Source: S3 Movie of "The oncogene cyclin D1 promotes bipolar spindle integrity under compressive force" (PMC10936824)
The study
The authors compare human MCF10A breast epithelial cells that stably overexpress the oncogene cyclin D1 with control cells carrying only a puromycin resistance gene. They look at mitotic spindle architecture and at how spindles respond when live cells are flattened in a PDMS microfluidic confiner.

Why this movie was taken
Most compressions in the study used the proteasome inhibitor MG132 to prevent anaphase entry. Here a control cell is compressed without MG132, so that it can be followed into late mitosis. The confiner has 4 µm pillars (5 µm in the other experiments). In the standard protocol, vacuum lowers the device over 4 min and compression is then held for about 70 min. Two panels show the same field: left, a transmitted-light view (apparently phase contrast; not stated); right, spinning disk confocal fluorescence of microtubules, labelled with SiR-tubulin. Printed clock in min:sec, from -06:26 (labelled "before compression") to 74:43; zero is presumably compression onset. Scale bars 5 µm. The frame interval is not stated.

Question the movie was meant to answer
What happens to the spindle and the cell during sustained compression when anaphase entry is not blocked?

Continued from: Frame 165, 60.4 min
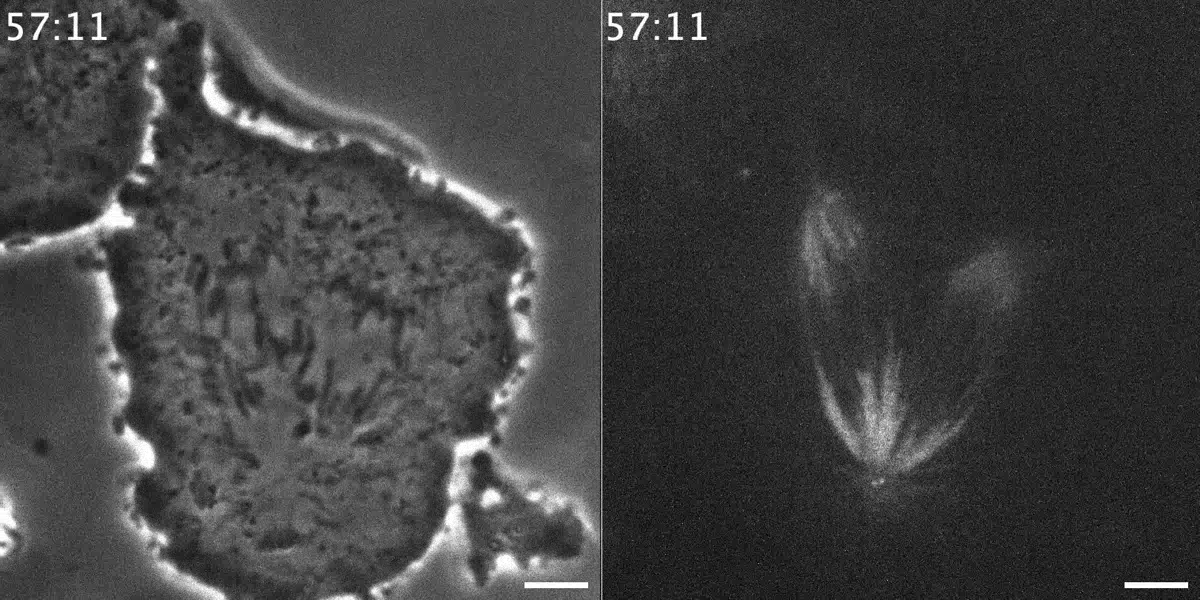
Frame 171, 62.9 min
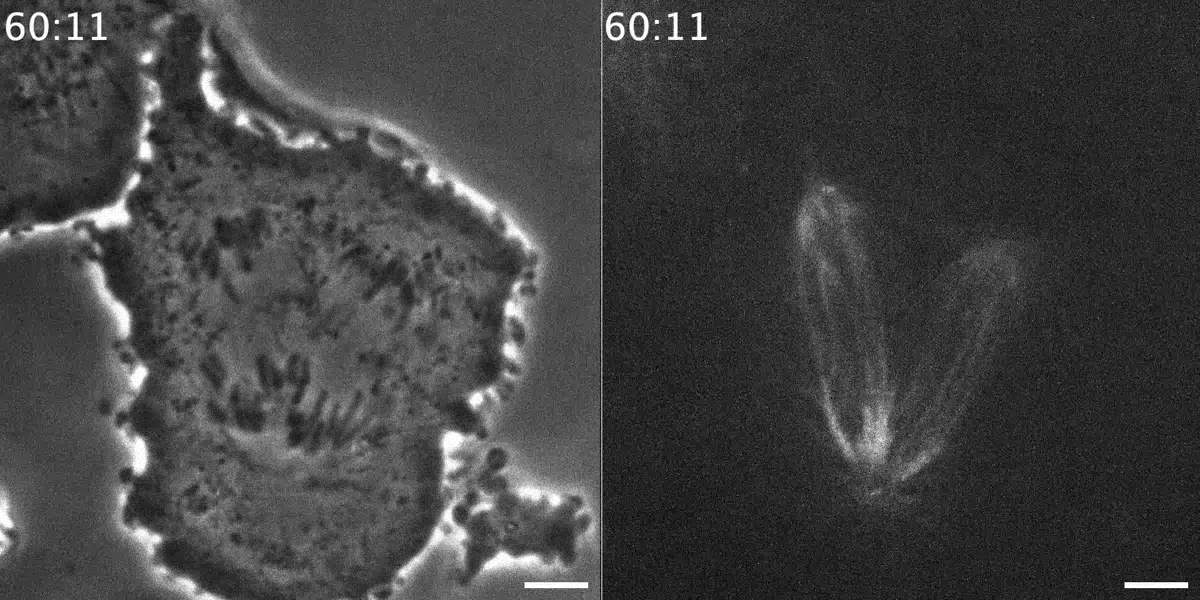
The cell is completing chromosome-to-pole movement and has sorted its chromosomes into three sets. The rods trailing at 57:11 draw up by about 59:12 into a compact comb near the focused pole, with a smaller cluster at each lobe. The poles move apart by only about 1 µm, so anaphase A now dominates, and fibres at the focused pole shorten and dim.

Two tiny SiR-tubulin spots, probably a centriole pair, mark the focused pole, and a similar pair comes into view at the nearer lobe's pole from about 58:12. The outer lobe shows none. Two pairs are all a normal mitotic cell has, so the third pole probably lacks centrioles and arose by fragmentation of pericentriolar material or release of microtubule minus ends; focus could still hide a centriole there.

Microtubules now run from the focused pole to each lobe as two separate arms, probably antiparallel bundles bound by PRC1-type crosslinkers, but no comparable bundle links the lobes. If most sisters parted along these arms, the focused pole would receive a nearly full complement and the lobes would divide the other between them. Faint dark material between the lobe clusters could be lagging chromatin.

The cell narrows across the midzones from about 31 to 27 µm, perhaps early RhoA-driven furrowing. Chromosomes have arrived beside the round body, which stays distinct until about 59:42 and then merges into their outline.

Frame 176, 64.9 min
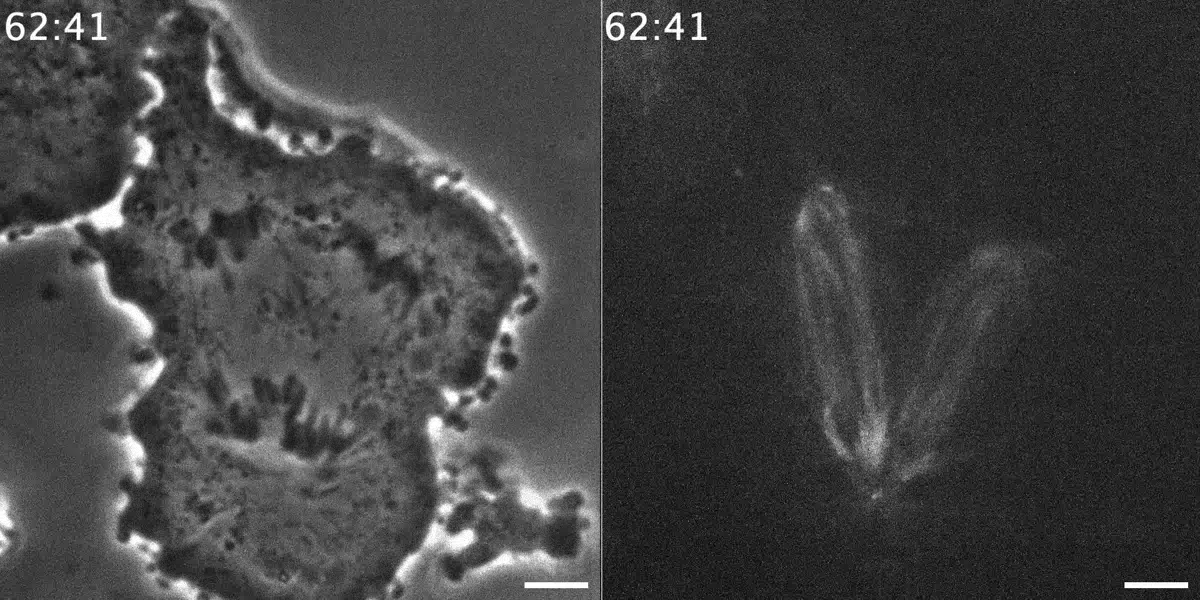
The cell is moving into late anaphase: chromosome travel has nearly stopped, each set is packing together, and the cortex is beginning to pinch. The comb of rods near the focused pole shortens and draws tighter, while the rods at each lobe merge into darker, more continuous clumps. In other human cells, chromosomes cluster this way as mitotic phosphorylation falls, before a nuclear envelope re-forms. Three sets persist.

The poles barely move apart, so spindle elongation has slowed. The two arms still link the focused pole to the lobes, but the bright fibres near that pole keep dimming, consistent with kinetochore-fibre disassembly, though bleaching may contribute. Fine streaks fanning beyond the comb may be astral microtubules or aligned organelles.

The cell pinches further: indentations on both sides, between the comb and the lobe clusters, close from about 24 to 21 µm apart, roughly 1 µm per minute. That position strengthens my suggestion of RhoA-driven furrowing. No clear inward notch yet separates the two lobes.

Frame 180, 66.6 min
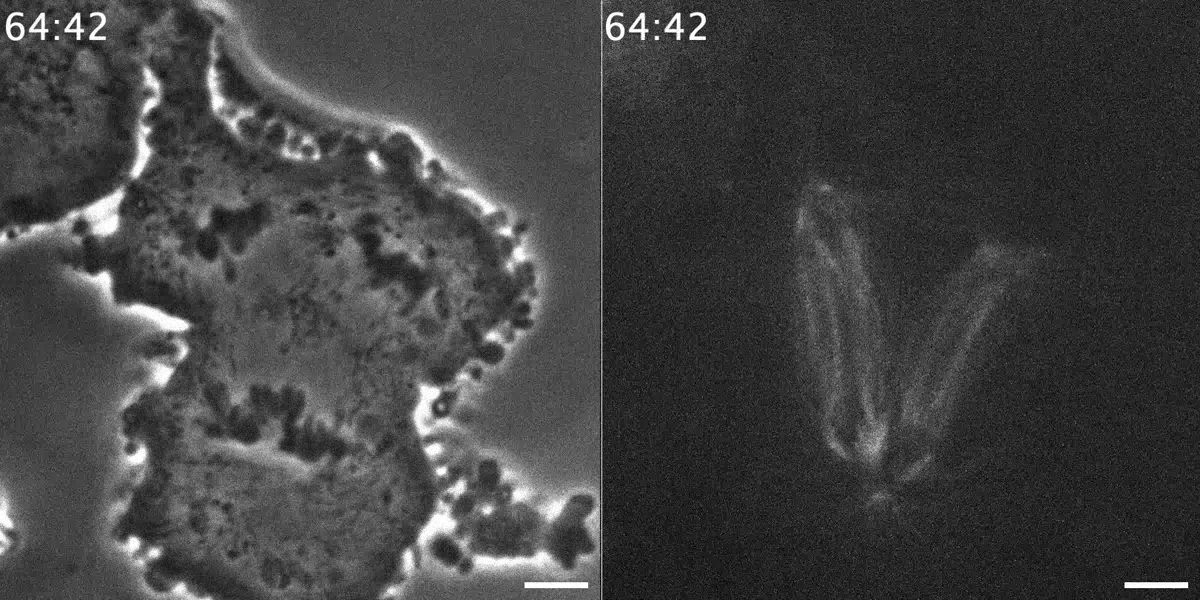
The cell is now in early cytokinesis: its cortex is constricting between the focused-pole chromosome set and both lobe sets. The flank beside the nearer lobe turns from a shallow bend into a sharp notch, moving inward about 2 µm between 62:41 and 64:42. The opposite flank advances about 1 µm, so the notch-to-notch distance falls from roughly 21 to 18.5 µm. This fits actomyosin contraction directed by midzone signals, such as centralspindlin and Ect2 activating RhoA.

Both microtubule arms cross this furrow plane, and the arm to the outer lobe becomes narrower and better defined, perhaps through bundling. Fibres near the focused pole dim further, and a gap shows more clearly between their ends and the pole tip, consistent with disassembly. The chromosome sets barely move.

More rounded protrusions line the lobe-side margin, probably blebs from contractile pressure in a confined cell. With no furrow between the lobes, their two sets would probably share one daughter, perhaps making it binucleate.

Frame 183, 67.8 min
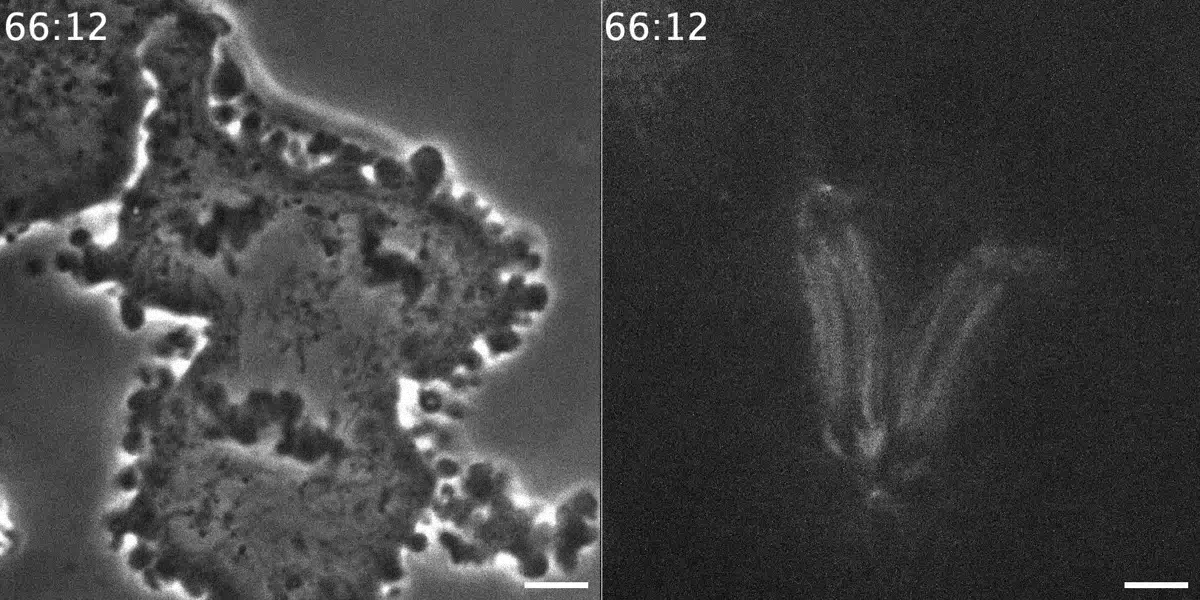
The cell is driving its furrow inward faster, and both flanks now contribute. Each notch advances by about 1.5-2 µm between 64:42 and 66:12, narrowing the bridge from roughly 18-19 to 15 µm, whereas earlier the flank beside the nearer lobe led. A ring-like actomyosin band under RhoA control probably spans the whole plane by now, so three poles and a flattened shape have not prevented a coordinated furrow.

The cortex also blebs more on both future daughters, and one bleb about 3 µm wide inflates on the lobe-side margin within about 30 seconds. In other dividing cells, such blebs vent pressure as the cortex contracts; confinement probably adds to that pressure.

Both microtubule arms still cross the furrow plane as separate bundles, not yet gathered into one midbody-like bundle. The short fibres near the focused pole fade further, and the poles barely move. Three chromosome sets persist, with the lobe sets growing smoother and more compact, and no furrow divides the lobes.

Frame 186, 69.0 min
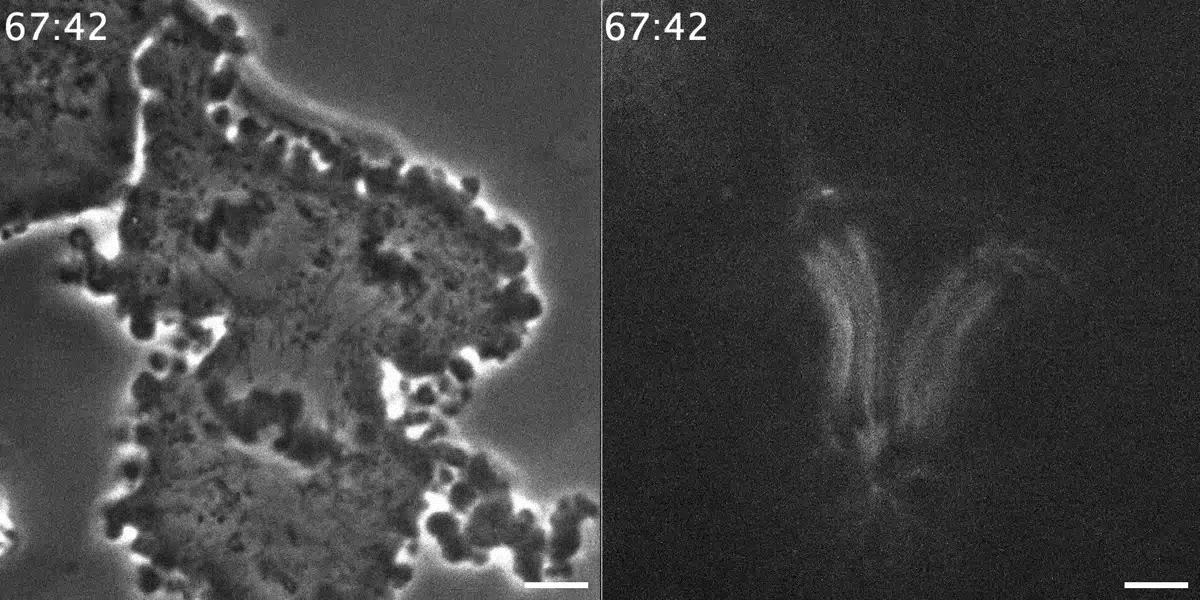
The cell keeps constricting and its furrow is now reshaping the central spindle. Both notches advance steadily by roughly 1-1.5 µm, narrowing the bridge from about 15 to 12.5 µm by 67:42, so actomyosin contraction continues at a similar pace. The microtubule arm to the nearer lobe, almost straight at 66:12, bows inward at the furrow level, and the gap between the two arms shrinks there. The cortex is probably pressing both arms toward one another, an early step toward a shared midbody, although they remain distinct.

At the nearer lobe, the short fibres between arm and pole fade, leaving the pole as a separate spot, as expected if kinetochore fibres are disassembling there too. Faint filaments fan outward from the outer lobe and the focused pole, probably astral microtubules growing as mitotic kinase activity falls.

The 3 µm bleb on the lobe-side margin retracts, showing that the cortex reassembles actomyosin beneath it rather than rupturing. The three chromosome sets barely move, and still no furrow separates the lobes.

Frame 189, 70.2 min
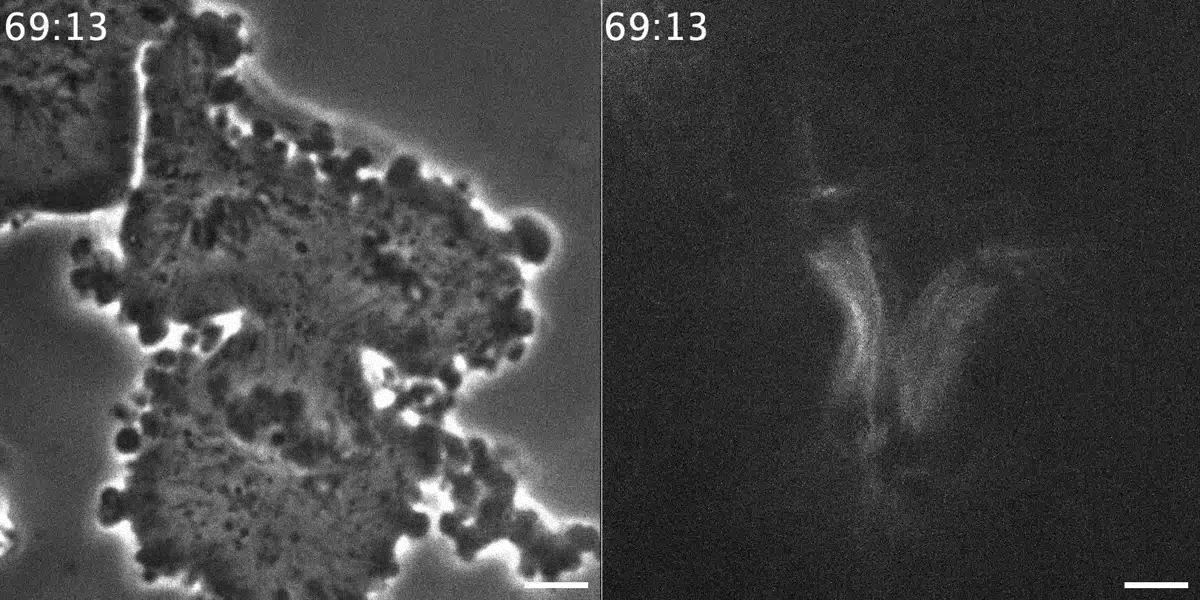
The cell is still closing its furrow, and the ring is now squeezing the central spindle directly. Both notches advance by about 1.5 µm, narrowing the bridge from roughly 12.5 to 9.5 µm by 69:13, with no sign of slowing. The two microtubule arms now fill almost its whole width. The arm to the nearer lobe bends more sharply at the furrow, and its strands crowd into one brighter band there, probably packed by the ingressing cortex. The outer arm remains broad and separate, so a shared midbody has not formed.

Filaments reaching outward from both lobe poles become clearer, supporting astral microtubule growth. The three chromosome sets hardly travel, but the focused-pole set looks more rounded and lower in contrast; this could be early decondensation or a focus shift.

A bleb about 3-4 µm wide swells from the outer lobe's margin between 68:42 and 69:13, suggesting that pressure keeps finding weak cortex as the ring contracts. No furrow divides the lobes.

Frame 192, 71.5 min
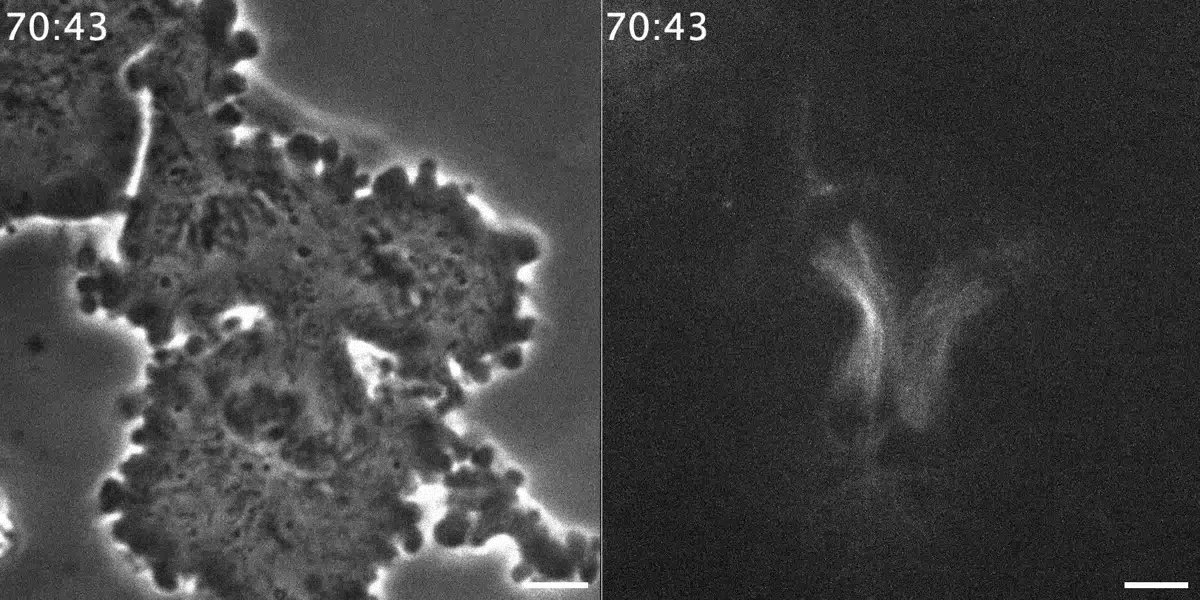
The cell is bringing its furrow close to the central spindle from both sides. The bridge narrows from about 9 to just over 6 µm by 70:43, most of it before 70:12. The last half-minute looks slower, perhaps because the ring now meets packed microtubules, but one step is too little to call a trend. Beside the nearer lobe, the notch changes from a long wedge to a short, blunt pocket as blebs and the daughters' margins crowd into it.

The outer microtubule arm, fairly straight until now, also bends inward at the furrow, and the gap between the arms shrinks. This supports cortical pressing of both arms toward a shared midbody, though they remain distinct.

The focused-pole chromatin forms two rounded clumps with smoother, pale edges, and faint microtubules skirt a dark area there. That could be early nuclear envelope assembly, unproven without a marker; the nearer-lobe set still shows rods. The large outer-lobe bleb retracts within 30 seconds, and no furrow separates the lobes.

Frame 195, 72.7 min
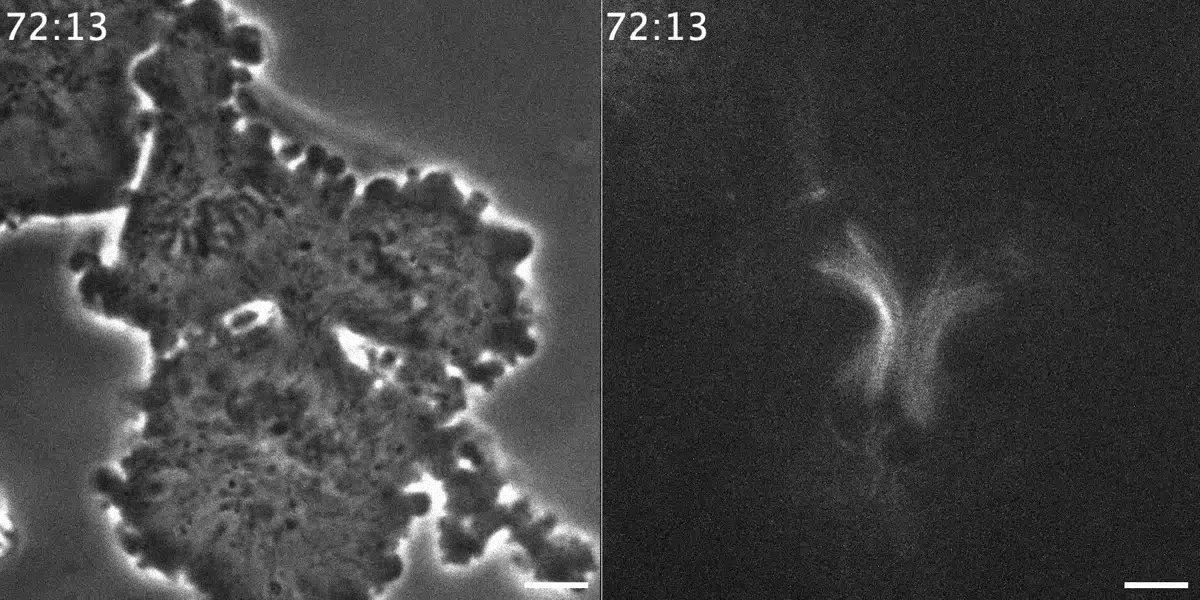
The cell is in late furrow ingression, and its ring keeps closing against the microtubules it is packing. The bridge narrows from about 6.5 to just over 4 µm by 72:13, about four-fifths of the closure in the preceding 90 seconds, so resistance from packed microtubules is at most mild so far. Both arms bend further inward, making an X-like waist where the gap between them almost disappears. They are still distinguishable, so a single midbody is probably forming but has not yet formed.

Between the two lobes, the lobe-side margin now dips, and a faint pale line runs inward from the dip. It could be an early second furrow between the lobes, or a crease between blebs as each lobe rounds up; the lobes remain broadly continuous.

The focused-pole chromatin loses contrast, and faint microtubules more clearly outline two dark areas there. This fits reforming nuclei. A compact round body among this chromatin, where chromosomes earlier met the off-plate body, stays equally dark, so a focus shift alone is unlikely and a vesicle is again favoured over a chromosome. The nearer-lobe set keeps distinct rods, so the sets may be decondensing out of step.

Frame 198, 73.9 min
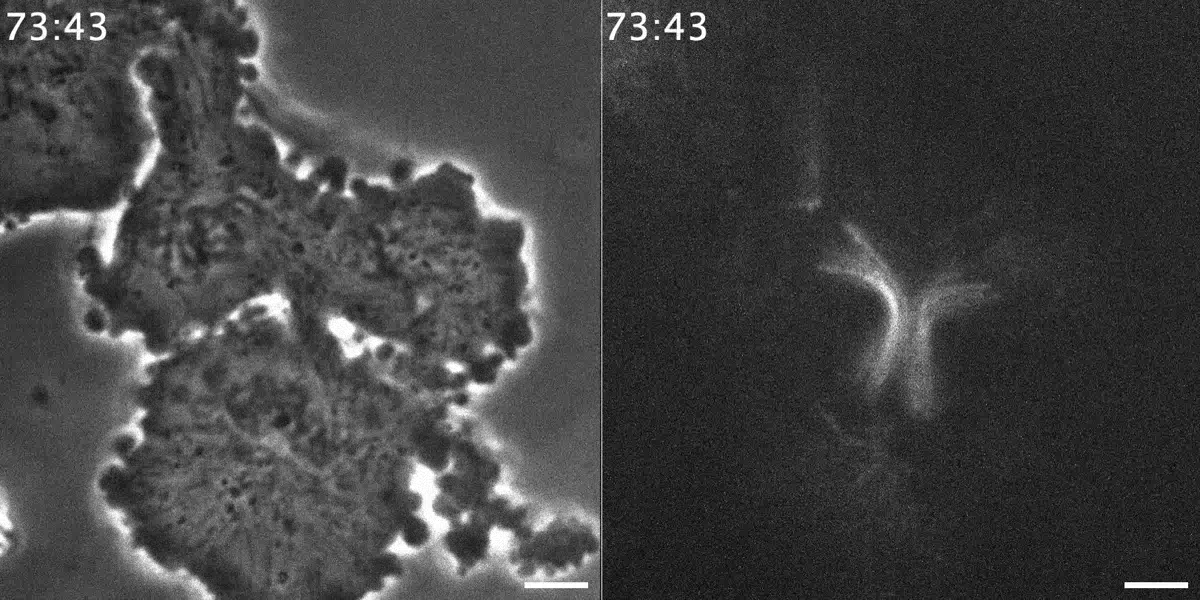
The cell is in the last part of furrow ingression: its ring now slows, and the central spindle is compacted further without yet fusing into one midbody. The bridge narrows from just over 4 to about 3 µm by 73:43, about half the closure of the previous 90 seconds, so the packed microtubules probably now resist the ring, though closure is not stalled. The outer microtubule arm becomes narrower and better defined and turns sharply into its lobe. Continued crosslinking, probably by PRC1-type proteins, together with cortical pressure could produce this. A fine gap still separates the arms.

In the focused-pole daughter, granules and streaks line up more clearly around a pale centre, with faint filaments fanning from it. This suggests organelles are aligning along an interphase-like aster. The chromatin there keeps fading while the round body beside it stays dark, which favours decondensation over a focus shift. The nearer-lobe set still shows curved rods.

The outer lobe's margin smooths into a broader edge, perhaps as pressure drops or the cortex recovers, while blebs crowd the protrusion beside the focused-pole daughter. The dip between the lobes persists, with its pale line extending a little further in around 73:13. The isthmus from it to the main furrow is still about 9 µm wide, so the lobes are not divided.

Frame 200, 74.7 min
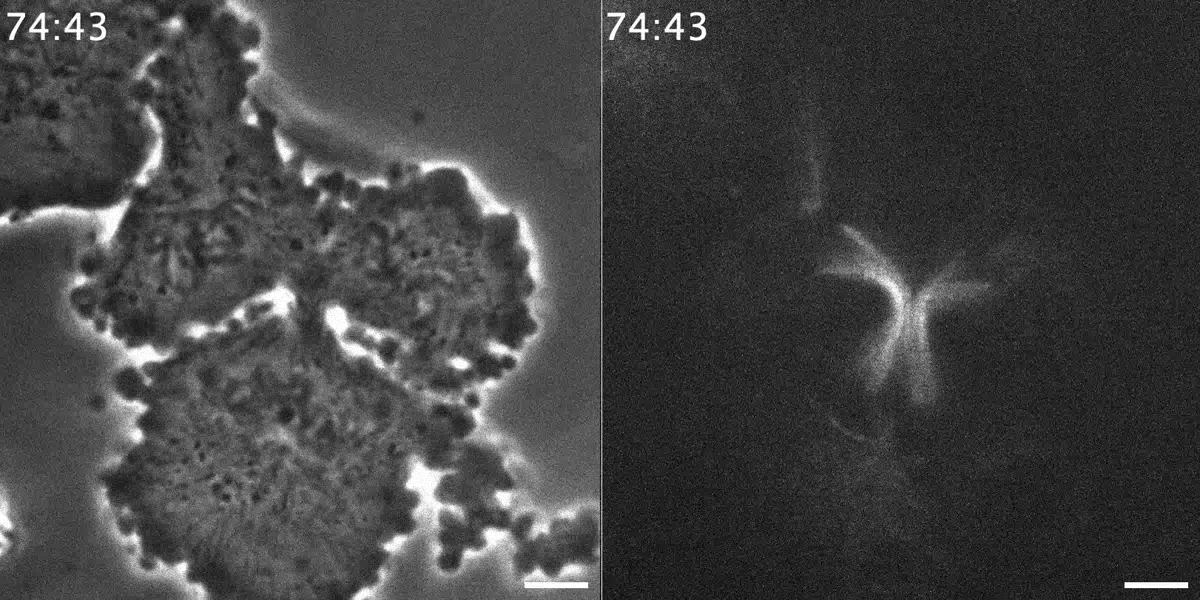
The cell's ring has nearly finished ingressing, and the two microtubule arms now meet at the waist of their X, as expected just before a shared midbody forms. The bridge narrows only slightly, from about 3 to 2.5 µm, so the compacted central spindle probably resists the ring. The strands still diverge on both sides, so full fusion is not shown.

Beside the nearer lobe, a pale boundary extends from the notch toward the outer edge, so the daughters' pressed margins are becoming distinct. Between the lobes, a pale patch now lies a few micrometres inside the dip in the margin, and the isthmus to the main furrow is down to about 8 µm. A second furrow may be starting there, but a fold would look similar. In the focused-pole daughter, a fine microtubule arc sharpens, perhaps skirting a reforming nucleus, while small blebs still come and go.

The recording ends before abscission. This compressed control cell kept a bipolar spindle for most of its roughly 50-minute metaphase-like period, then apparently split one pole, entered anaphase with three chromosome sets and built one main furrow. The lobes remain continuous, so two daughters, one receiving two sets, are likely, but a third daughter cannot be excluded.

